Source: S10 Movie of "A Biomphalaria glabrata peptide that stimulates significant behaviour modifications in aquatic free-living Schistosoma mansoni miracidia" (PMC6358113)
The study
The authors fractionate water conditioned by the snail, an intermediate host of this parasite, identify peptides in it by mass spectrometry, and test synthetic versions on free-swimming miracidia (Puerto Rican strain, used about 2 h after hatching) by filming them under a microscope.

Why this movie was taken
It is a late observation, 30 min after addition of P12, a synthetic 13-residue peptide, labelled 74.2 nM. A companion movie shows 7.42 µM at the same time. In the assay, about 30 miracidia are in spring water in a Petri dish and 2 µl of test solution is added at the centre. Inverted light microscope, no fluorescent marker, single panel. The camera records at 25 frames per second; playback is 2x. The printed label is fixed, not a running clock. No scale bar; the field stated for the assay (2.5 × 1.875 mm) seems too large for this closer view, so scale is unsure. The frames may come from more than one field or clip (unsure).

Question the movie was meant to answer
What do the miracidia look like and how do they behave 30 min after this dose of peptide?

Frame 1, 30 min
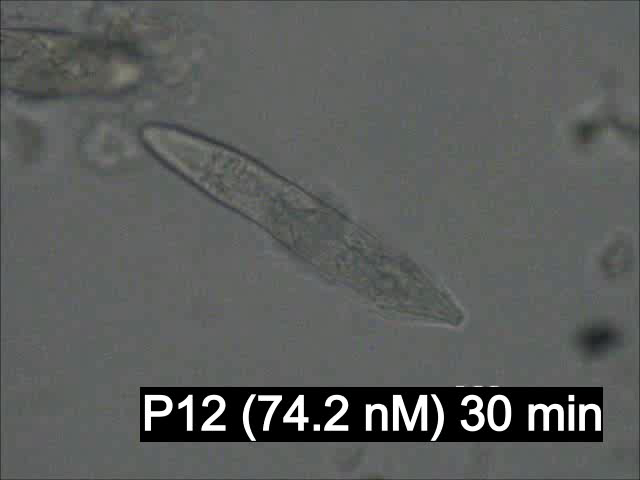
A miracidium is a free-swimming, non-feeding larva that lives on stored glycogen and has only hours to find a snail. Its outer cover is a set of flat ciliated epidermal plates separated by narrow ridges. The cilia drive swimming, while circular and longitudinal muscles beneath them lengthen, shorten and bend the body. At the front, the apical papilla carries sensory endings and gland openings used in host recognition and penetration. Snail-derived molecules are known to make miracidia turn more and stay near the source; after entry, the larva sheds its plates and becomes a sporocyst. The experiment asks whether one snail peptide, P12, still alters behaviour or body form after 30 min.

The larva in the centre is extended, probably with its circular muscles contracted and its longitudinal muscles relaxed, since its body is long and slender. Its outline is continuous and its granular interior is retained, so there is no sign of gross lysis. The narrow, nipple-like end is probably the apical papilla, and faint fuzz along the flanks may be cilia, though individual cilia are not resolved. A second larva lies nearby beside rounded material that could be shed plates, secretion or debris. One frame cannot show whether either larva is swimming, and there is no untreated control here.

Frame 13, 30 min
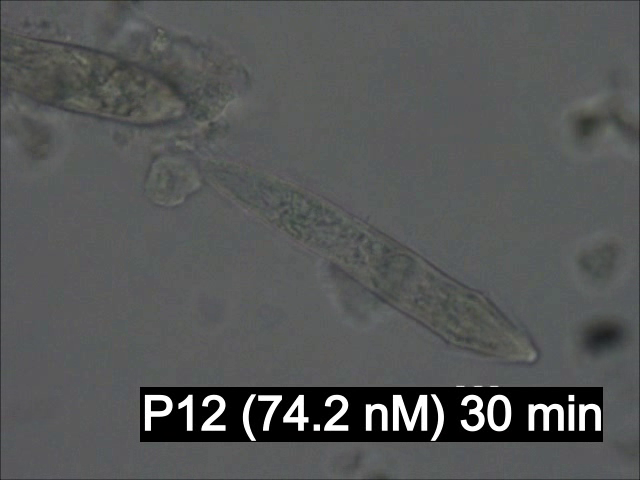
The central larva advances papilla-first by only about a fifth of its body length and stays extended, so it is not swimming freely. Miracidia normally cover many body lengths each second. The rounded body behind its tail and the neighbouring larva travel in nearly the same direction, while debris ahead stays put. This shared movement fits drift in a local current, or larvae tethered together by sticky material, better than strong ciliary propulsion by one animal; slow pulling by the central larva remains possible.

The front end now shows shoulders below a narrow tip, supporting its identification as the apical papilla. Body length hardly changes, so there is no clear cycle of muscle shortening. A soft flap moves with the mid-flank and is probably a loosening ciliated plate, though adhering secretion could look the same; some of the fuzz I called cilia may be this material. The cloud at the neighbour's tip becomes clearer mainly through focus, so fresh release is not shown.

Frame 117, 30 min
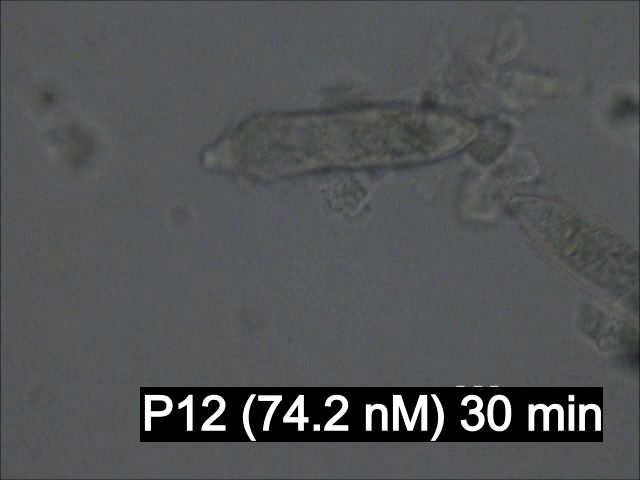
The two larvae, joined near their tails, travel as a linked pair, with the first larva leading papilla-first and its neighbour towed tail-first. Part of the shift across the field is repositioning, but late in the interval debris stays still while the junction advances by more than half a body length. That is real, though far slower than free swimming. The first larva's cilia could drive it; their beat is not resolved.

The neighbour clearly still carries cilia: a collar of hairs surrounds its front, behind a nipple-like apical papilla, and lies differently from frame to frame, probably beating. Its rear half shows a smooth, dark outline. Its papilla points away from the first larva, so the tip I described earlier is its tail, and the cloud there cannot be apical gland secretion.

The rounded bodies between the tails hold while the neighbour swings from nearly in line to an angle, which supports a flexible, sticky tether. The first larva's flank body travels with it. These bodies are probably loosened ciliated plates, fitting early sporocyst transformation, but new shedding, or P12 as its cause, is not shown.

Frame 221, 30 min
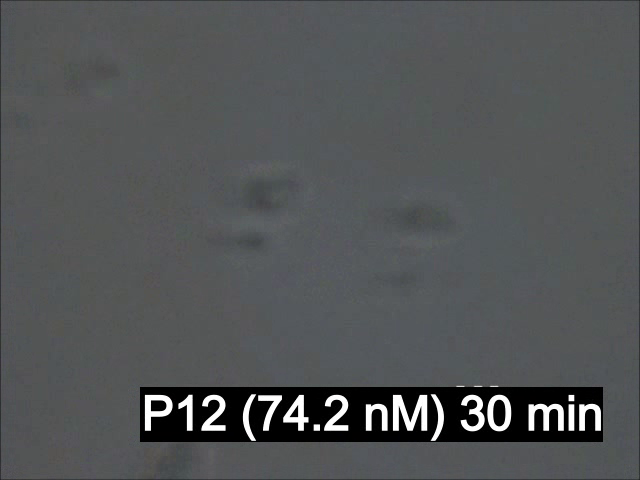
The two larvae turn together while still tethered, their junction sliding forward by about another third of a body length, and then almost stop. The first larva swings from a slant to steep while its neighbour rotates the same way by a similar amount. Nearby debris stays put, so turn and advance are real. With papillae facing away from each other, unequal ciliary thrust could both tow and turn the pair. That is my guess; a local current could also swing them if the debris is stuck to the dish.

The flank body that had travelled with the first larva stops beside a darker piece of debris while the larva's tail and the junction move on. It is therefore probably no longer attached, although the dark debris could have caught it.

Once the field is repositioned, the neighbour is seen whole, extended and with its papilla out, its tail still joined to the first larva. The first larva stays only partly in view, so its length cannot be followed. The pointed ends that later show at the edges of the field cannot be assigned to particular larvae, so separation or escape is not shown.

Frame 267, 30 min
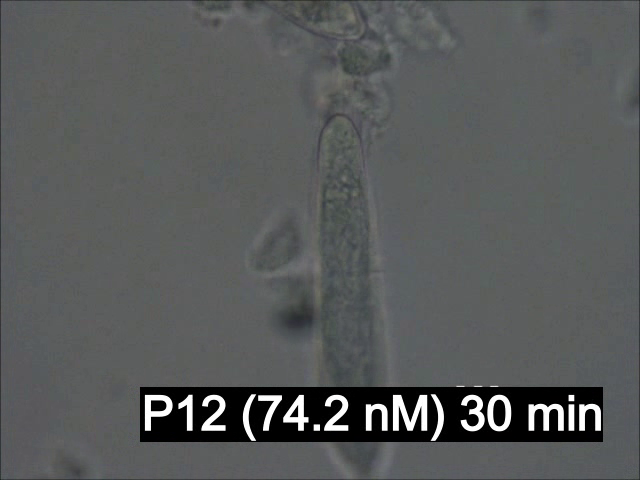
The larva's longitudinal muscles contract hard, the first full contraction seen here, and it then lengthens again while still tethered. What is probably the same pair, joined at the tails, comes back into view with the first larva long and slender. Its tail and front then draw together until it is only about half its length, with a bulging front nearly twice the usual width behind a narrow tail. Contents displaced by true shortening would do this, and the speed and widening make tilt a poor explanation. Circular muscles squeezing the fluid-filled body, with longitudinal muscles relaxing, would drive the re-extension, which takes longer than the contraction.

The neighbour's tail and the rounded bodies are pulled toward the larva as it shortens and are pushed back as it extends, so the tether carries force both ways. The larva gains no ground.

Its tail changes from tapered to blunt as it extends, with a thin clear rim outside the granular interior, perhaps a lifting surface layer or just the ciliary fringe. The flank body stays beside stationary debris as the tail slides past, so it is probably not attached.

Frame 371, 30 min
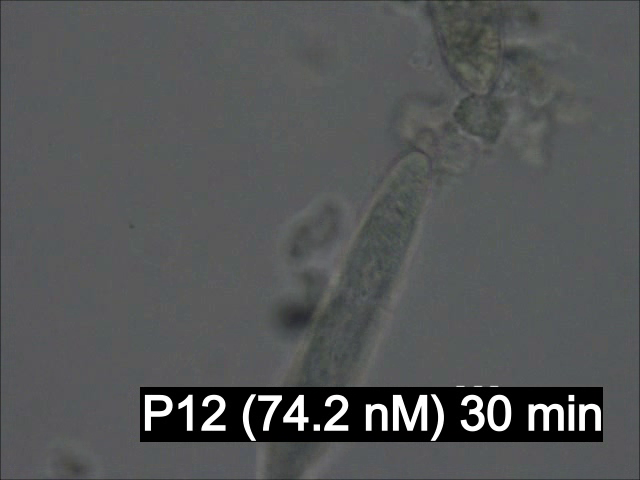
The larva's longitudinal muscles contract hard three times in succession, and each time it elongates again in a new direction. In each cycle its tail and front draw together to about half its former length, with a bulbous front nearly twice its earlier width behind a narrow tail. The widening fits contents displaced by true shortening, strongest at the front, better than foreshortening alone. The papilla is no longer evident at the peak and may be withdrawn.

The tail clump and neighbour are dragged along, so the tether carries the pull. Contraction is quick; the body may stay balled briefly, and re-extension takes somewhat longer. Each re-extension leaves it at a greater slant, perhaps redirecting its front as in the squeezing used to enter a snail. Between contractions it stays long and slender. Muscles and their nervous control clearly survive after 30 min, though linking this to P12 needs a control.

The tail tapers when pulled and blunts when extended, so its changing shape reflects muscle activity rather than surface loss. The flank body stays put throughout, so it is not fixed to the body wall now; it could still be a plate that came loose earlier.

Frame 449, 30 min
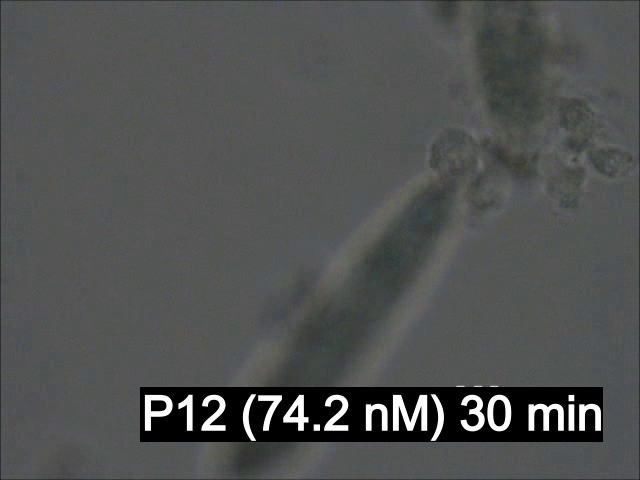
The larva completes three more strong contractions and re-extensions against its tether, the first two close together and the third after a pause. Its longitudinal muscles draw the body short and broad, pulling the tail to a taper. The material joining it to its neighbour stretches into taut strands instead of breaking, and the neighbour's tail is dragged toward it, then returns when the larva lengthens. The join is therefore extensible. Elongation again brings the body out at a greater slant, with a blunt tail, after which it stays extended with little further change, so effort comes in bouts.

As the larva re-extends from the second contraction, the granular flank body that had stayed put drifts away past its tail while the dark debris remains. The sweeping body or a ciliary current could have moved it. It had travelled with this larva earlier, so it may be a plate already loose, but its origin is unseen.

At the end only the focus changes, showing the junction bodies as separate, rounded, granular, cell-like objects. That fits rounded-up shed ciliated plates, though their origin is unseen.

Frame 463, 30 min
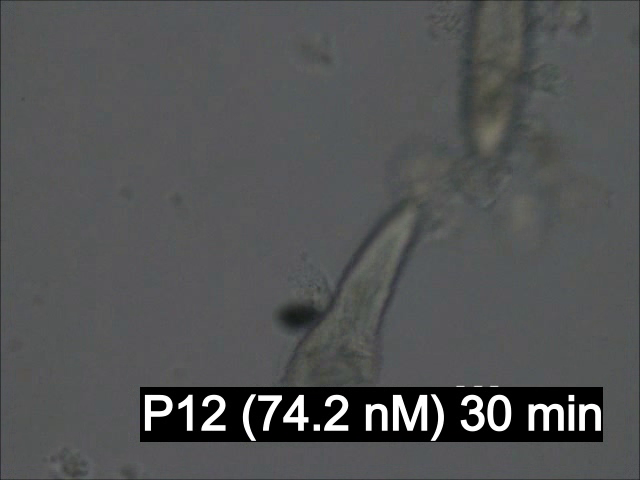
The larva's longitudinal muscles start another strong contraction after a spell of staying extended, so the bouts I described are recurring. Once the focus returns to the body, the larva is still long and slender. Its front then draws back until it no longer shows beyond the label, while the part still visible broadens and the tail is pulled to a narrow taper. Body contents displaced toward the shortening front would explain that flare. The tail slides away from the junction and the neighbour's tail follows it, so the join still transmits the pull.

The granular bodies lie at a different depth from the larva, since they blur as its outline sharpens. Only some of them are therefore likely to bear load; finer material seen between the two tails may be the actual tether. A fuzzy tuft on the neighbour's flank travels with that animal, so it is attached, perhaps a loosening ciliated plate. The first larva's dark flank body again stays put as the body slides past. No new shedding is visible.

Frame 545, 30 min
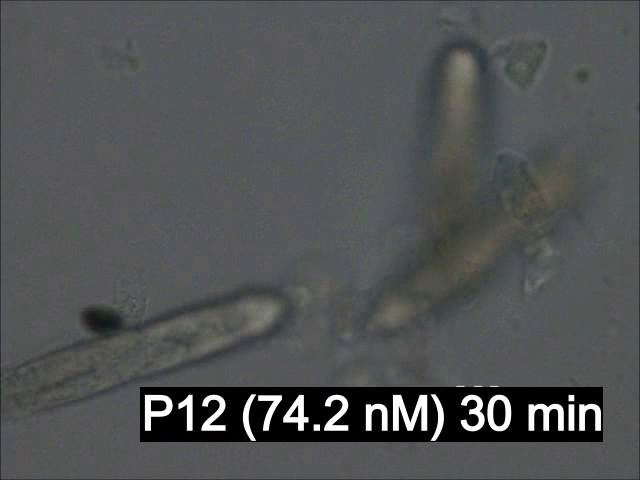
The first larva completes its contraction and soon fires another, so these bouts come in quick succession. Each time its longitudinal muscles draw it to roughly half length, with a bulbous front and tapered tail, and it lengthens again rather more slowly. The neighbour's tail follows the pull nearly step for step, so the tether transmits force without breaking.

The larva then stays extended and turns steadily flatter about its contact with the dark flank body, which keeps its place relative to debris even after the field is repositioned. That contact probably acts as a pivot. The neighbour swings over too, while its own muscle effort stays unclear.

A third larva enters blunt end first beyond the neighbour while debris holds still, so its rear leads; it draws back, pushes in again and later stands upright. Backing in fits turning or being pulled by its unseen front better than swimming. A wispy, hair-like tuft moves with its blunt end and changes shape from frame to frame, perhaps cilia on a loosening plate. It overlaps the neighbour at another depth, so attachment cannot be judged. Translucent, granular sheets beside the neighbour are compatible with shed plates, though no detachment is seen.

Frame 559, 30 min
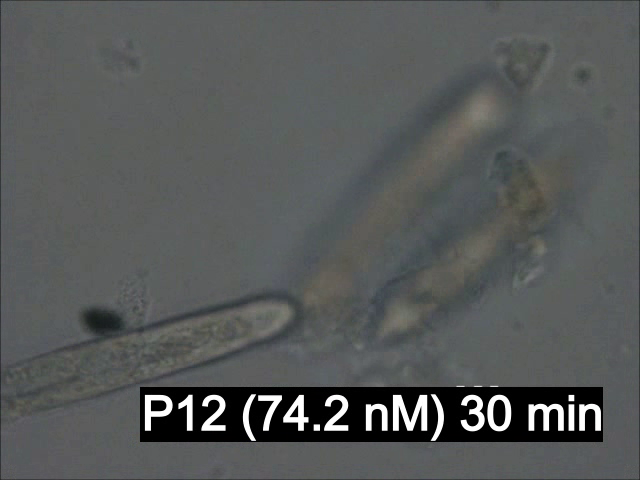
The third larva is moving under its own power while the other two rest. It swings from upright to a slant almost parallel with the neighbour, which barely shifts, as do the granular sheets and nearby debris. A current strong enough to turn this larva should also have disturbed the loose material, so muscle bending or ciliary thrust is more likely; neither is resolved.

Its visible body becomes much longer as its near end comes down beside the junction. At first only its far end was sharp, so it was probably pointing steeply through the depth of the water and has now settled flatter; true elongation could add to this. It turns without dragging the neighbour, so the two are not firmly bound along their bodies. Its near end may share the sticky junction, but overlap at another depth could look the same.

The first larva stays extended between bouts, its rounded tail and granular interior intact.

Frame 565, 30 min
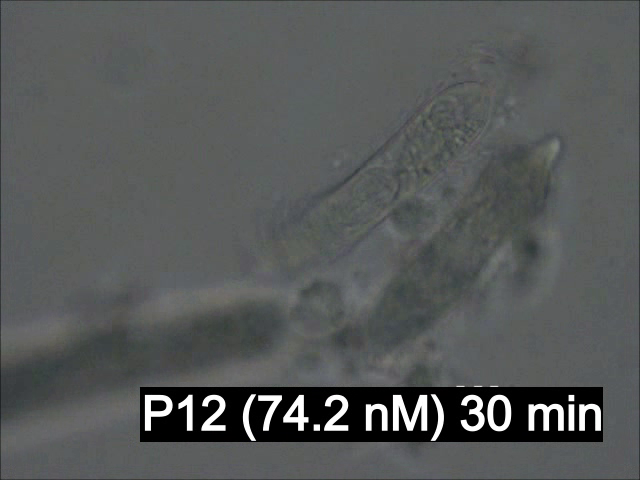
The third larva bends its own body while the other two stay nearly in place, so its body-wall muscles are probably active too. It goes from nearly straight to curved, then partly straightens, and its near end shifts away from the junction to lie alongside the first larva's tail. That makes overlap at another depth likelier than the shared sticky attachment I suggested.

As focus reaches this larva, a hair-like fringe, almost certainly cilia, shows along its flank and around its blunt end. At least some ciliated plates therefore remain after 30 min, and it has not fully become a sporocyst. Beating cannot be judged here. Inside, a smooth oval lies mid-body and a cluster of rounded, cell-like bodies fills the blunt end. Since miracidia carry germinal cells toward the rear, the blunt end is probably its tail and the oval perhaps its neural mass.

The neighbour's pointed papilla is now sharp, confirming its orientation. A round, granular body at the junction also sharpens, still compatible with a curled plate.

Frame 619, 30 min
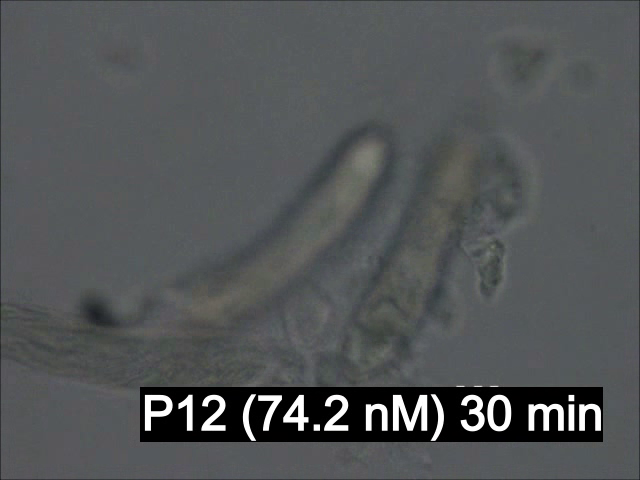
The neighbour now uses its own muscles, which settles a point I had left unclear. Its pointed papilla goes in and out more than once: it withdraws, leaving a rounded front, then pushes out again as the body lengthens into a slim, lengthwise-creased cone, and later the front shortens and broadens once more before the point returns. Longitudinal or retractor muscles probably draw the tip in, and circular squeezing probably drives it out; focus alone would not remove and reshape the whole front. Other work links this kind of probing to host entry, but no host is present here.

The third larva alternately bends and straightens, its front sweeping aside and back several times, while its rear shifts by about a quarter of its length toward the first larva, over which its leading end tapers. Its rear leaves nearby debris and moves relative to the junction body, so it is not fixed there. This supports its blunt end being the tail. Muscle or cilia could drive this slow advance.

A late focus change brings wavy lengthwise lines into view on the extended first larva, perhaps flattened cilia or surface folds. Fresh shedding is not evident.

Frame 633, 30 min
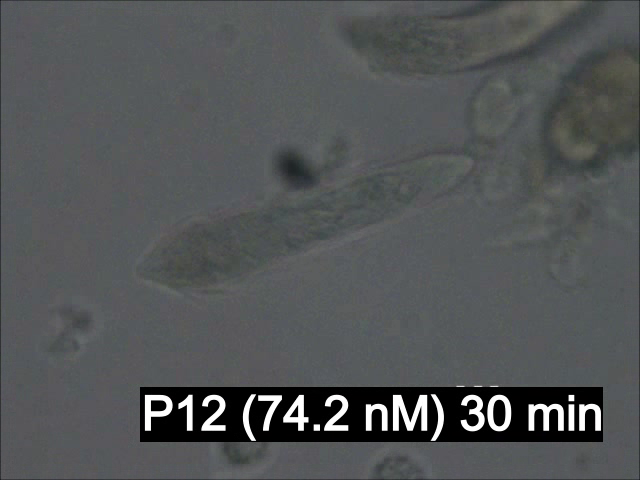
The neighbour makes its strongest contraction yet, drawing itself into a compact ball less than half its former length. Its front retracts toward the junction and then its tail end pulls in too, while its girth increases by roughly half and its contents look denser. That fits longitudinal muscles packing the tissues together, although some upward tilt may exaggerate the shortening. It is still rounded at the end, so re-extension is not shown.

The granular sheet beside its front stays put as the body withdraws. It was therefore not firmly attached; it could be shed plate material, but its origin remains unseen.

The third larva bends, flattens its angle and lifts its front clear of the first larva, moving away relative to the dark flank body. This confirms that it was overlapping rather than tethered there.

The first larva stays extended, with a conical papilla and a clear fringe along its granular body, perhaps cilia or a lifting surface layer. Its join to the neighbour is not clearly broken.

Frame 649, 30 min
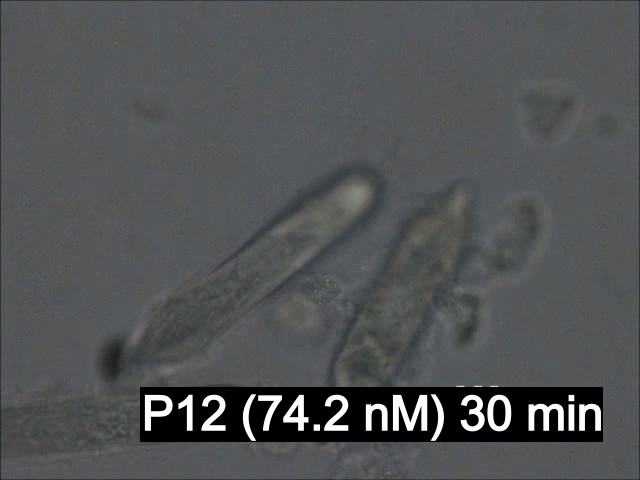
The neighbour recovers from its strongest contraction: its compact ball becomes an elongated body again, and its narrow papilla is visible once the whole front is in view. Circular muscles probably squeeze it back out while the longitudinal muscles relax, so the balling was reversible muscle work rather than collapse.

The third larva unbends and swings its tapered front back until it meets the dark body beside the first larva. Its blunt rear stays out of focus, probably at another depth. Bending muscles are a likely cause, with ciliary thrust unresolved.

The first larva turns flatter with little length change, its tail swinging away from that dark body while the body and nearby debris hold still. Passive pulling by the re-extending neighbour could turn it. Granular, rounded bodies now appear sharp in the gap between the tails, one capping the neighbour's tail. They may therefore carry more of the tether's load than I suggested, and they could be shed plates, though shedding itself remains unseen.

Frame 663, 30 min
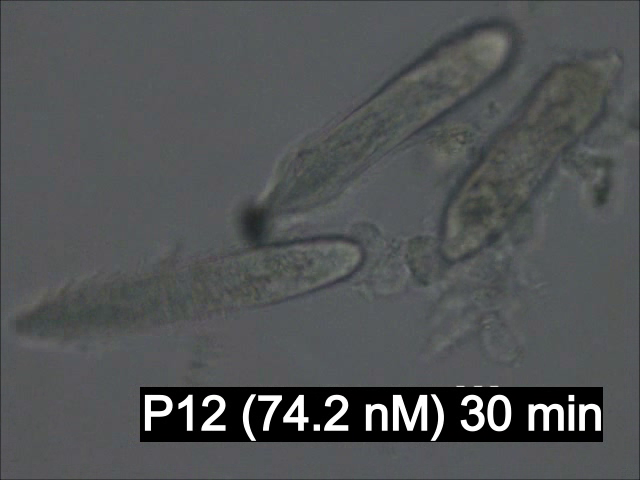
The first larva still carries cilia: a hair-like fringe stands out along its front half. This favours cilia over a lifting surface layer for the fringe I left uncertain. Its tail half has a clean, smooth edge, and pale, rounded, granular bodies cluster against the tail. Rear plates may have been shed while front ones remain, but focus differs along the body and no plate is seen leaving.

This larva briefly swings to a steeper angle and then returns, while the third larva holds its length and angle with its tapered front at the dark body, so a current is an unlikely cause. Its front then looks more drawn out, perhaps from mild circular-muscle squeezing, though motion blur limits this comparison. The neighbour leans over, its tail shifting toward the first larva's, and its front becomes squarer, with a small papilla at one corner.

The two tails face each other across the granular bodies, so the tether probably still holds. Dark, rounded contents in the neighbour's rear are probably germinal cells.

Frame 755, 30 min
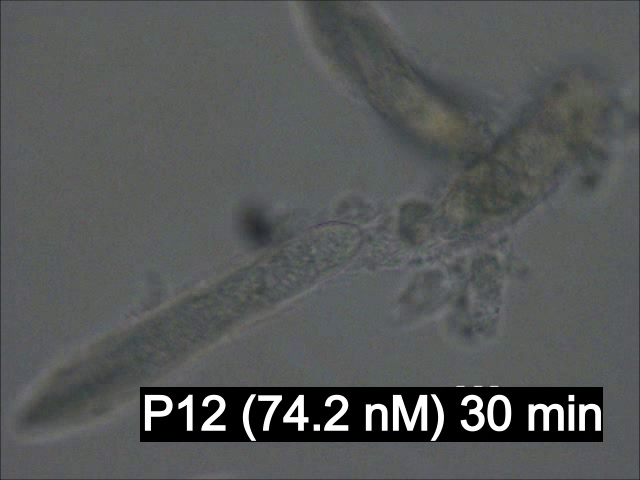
The third larva uses its muscles to redirect itself, so contraction followed by elongation is not special to the tethered first larva. It first lifts its tapered front off the dark body, then draws into a nearly round form well under half its former length, probably by longitudinal muscle contraction, although tilt may exaggerate this. Circular squeezing probably drives the re-extension that follows, with its front now turned through nearly a right angle and its blurred rear overlapping the neighbour. The dark body stays put, so it was not holding this larva.

The first larva shortens and recovers at least four times. The earlier three are partial, a drawing-back or sideways whip of the front by about a quarter of its length, one of them just before the third larva contracts. The last is stronger, to about 60% of its length, swelling its front behind a narrow tail, and re-extension leaves it at a steeper slant. It too redirects without escaping: fine, granular strands still bridge its tail and the neighbour's, supporting a persistent tether. The neighbour lengthens with a pointed papilla, then blurs and ends shorter with a blunt front.

The muscles of all three remain active, but neither free swimming nor fresh plate shedding appears.

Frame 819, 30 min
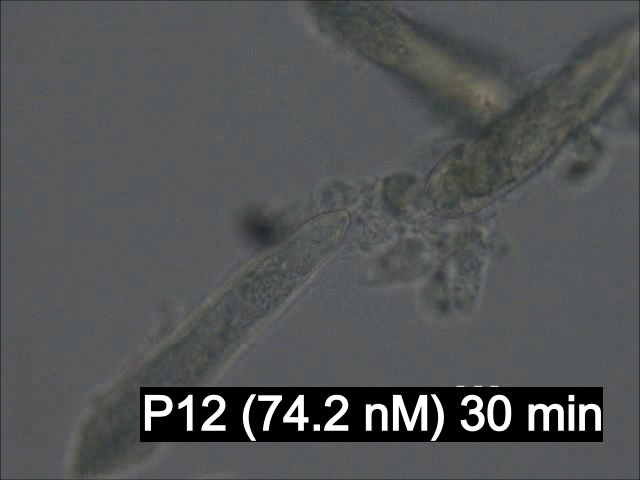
The first larva and its neighbour contract at nearly the same time, the first slightly earlier, but recover at different speeds. Longitudinal muscles probably pull the first larva to about half its length or less, with a bulging front behind a thin tail. The neighbour, which had just bent its front over and back, draws into a compact, round ball wider than its usual girth, though some end-on tilt may exaggerate this. The first larva re-extends at a steeper slant while the neighbour is still balled; the neighbour lengthens later. Each therefore seems to use its own muscles, although a tug through the tether could have triggered the near-shared start. The two tails remain linked by granular material, and both larvae end extended, the first with a broader front and a newly narrowed tail that may mark a slight new shortening.

As the neighbour's tail sharpens, a smooth, thin outline stands clear of its dark contents, with no resolved ciliary fringe. This could be a body surface exposed after rear plates were lost, but focus may hide cilia. The third larva swings its front to and fro several times, pivoting near its blurred rear.

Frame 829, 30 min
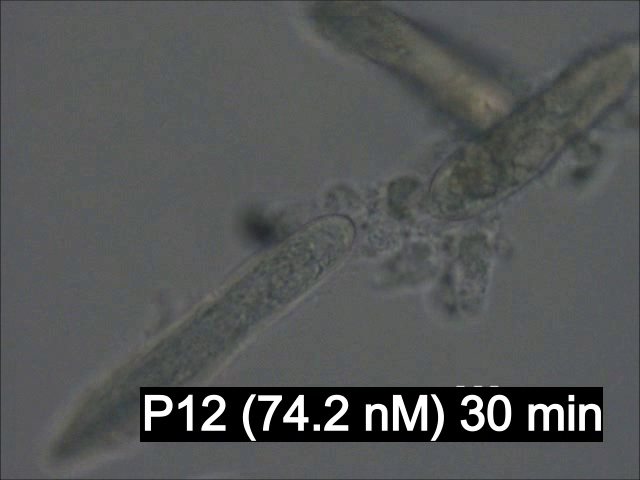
The first larva lengthens and slims, finishing a small cycle: its tail had been blunt and its body extended before the front broadened and the tail narrowed, so that change was a slight new shortening rather than late recovery. Its front now draws out from a bulge to a pointed cone while its pinched tail fills and becomes blunt, leaving the body nearly even in width. Circular squeezing at the front, with the rear relaxing, would push contents backward and explain both changes. The body also settles at a slightly flatter angle against the dark body, which stays put.

The tail nudges the granular bodies and the neighbour's tail slightly forward while the gap barely changes, so the junction still passes on a push. The neighbour flattens its angle too, probably by bending. A smooth oval appears ahead of its rounded rear contents; this may be a germinal or neural mass, revealed by focus or slight body rotation.

The third larva hardly moves, and no plate is seen leaving.

